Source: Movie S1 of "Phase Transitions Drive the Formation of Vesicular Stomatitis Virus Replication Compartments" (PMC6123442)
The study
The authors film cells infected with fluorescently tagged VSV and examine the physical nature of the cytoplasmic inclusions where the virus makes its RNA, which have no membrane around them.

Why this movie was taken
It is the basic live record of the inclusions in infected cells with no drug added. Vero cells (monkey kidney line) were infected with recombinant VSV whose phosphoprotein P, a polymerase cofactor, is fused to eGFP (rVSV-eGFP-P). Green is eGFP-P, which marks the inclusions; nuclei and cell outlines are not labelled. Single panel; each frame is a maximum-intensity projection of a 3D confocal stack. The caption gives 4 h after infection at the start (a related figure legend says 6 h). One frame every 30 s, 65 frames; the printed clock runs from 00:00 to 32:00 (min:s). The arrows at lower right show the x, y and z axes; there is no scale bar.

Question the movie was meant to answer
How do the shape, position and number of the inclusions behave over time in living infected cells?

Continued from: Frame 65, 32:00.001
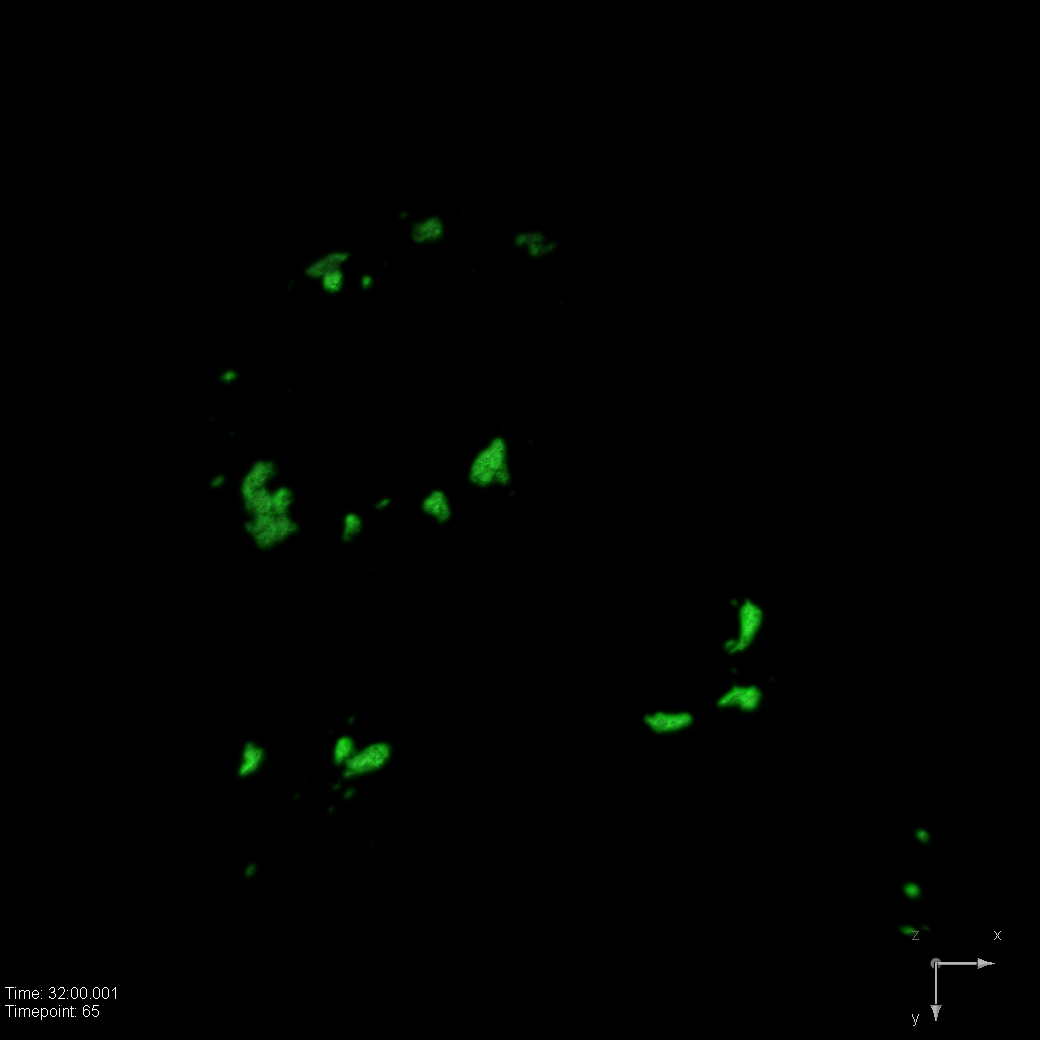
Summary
VSV makes its RNA in cytoplasmic inclusions that have no membrane and contain N, L and P. Here eGFP-P marks them, so the movie reports P rather than RNA synthesis. The inclusions behave as soft, cohesive bodies: cellular forces probably stretch them, and surface tension probably pulls them back. In the most active cell, an arch breaks (4:30–5:00), a dumbbell divides (9:30–10:00), and a long band parts (14:00–15:00) and breaks again by 15:30, one fragment joining its neighbour by 16:00. A small round inclusion there separates at 11:00 and is joined again by 12:30. One dumbbell daughter becomes nearly circular by 16:00, is drawn into a hook by 18:00 and breaks by 19:00; its two pieces meet again and form one compact body by 24:30. Its sister nearly divides at 27:30, is a smooth oval by 30:00 and is notched again by 32:00. In the compact group, two small neighbours join by 14:00, lose their waist by 17:00 and stay together. Rounding is repeatedly reversed, so the inclusions in the active cell never settle into spheres.

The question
The movie answers this clearly for shape and position, and partly for number. Shapes change within minutes (compare 12:30, 19:30 and 26:30), while inclusions stay in broadly the same regions, many around the nucleus-like dark area (0:00 and 32:00). Number changes both ways: fission is clearest at 9:30–10:00 and 18:30–19:00, fusion at 23:30–24:30 and in the compact pair at 14:00–17:00. The compact group's four main inclusions become three, but the sprawling cell shows no steady coarsening (about 11 visible bodies and puncta at both ends). Depth overlap leaves some contacts uncertain. Liquid-like behaviour is strongly supported, but this movie does not test molecular exchange, viscosity or the source of the forces. The study's companion movies bear on two of these: after photobleaching of part of an inclusion, P signal partly returns, and with nocodazole, which depolymerizes microtubules, inclusions are rounder and stiller yet still fuse.

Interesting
1. The compact group deforms less than the sprawling cell: its outlines shift about half as much per 30 s. The small isolated group changes least, and similar-sized bodies in the sprawling cell change more, so size alone does not explain it. Viscosity, infection stage or cellular forces could differ. The difference is fairly sure, its cause unknown. FRAP and tracer-particle tracking in the same cells, followed by cytoskeletal drugs, would separate material from force.

2. Inclusions are drawn out along the dark area's rim, as in the spindle at 26:30, while neighbours relax. Local pulling or squeezing between nucleus and organelles could do this; I am moderately sure that forces are local. In the nocodazole movie, outlines change only about a third as much per frame as in the sprawling cell, so microtubules probably help to drive the deformation (rounding with nocodazole is also reviewed in PMC8230417). Actin may instead confine inclusions, which move more in latrunculin-treated lung cells (PMC10939199). Nuclear and microtubule labels, with drug added to the same cell during filming, would test this.

3. P is excluded from gaps that open and close (the hole at 0:00, the cupped gap at 12:30). Organelles may indent or pass through inclusions, but loops of inclusion material around plain cytoplasm would look similar. Confidence is low; live mitochondrial, ER and lipid-droplet markers, or correlative electron microscopy, would tell.

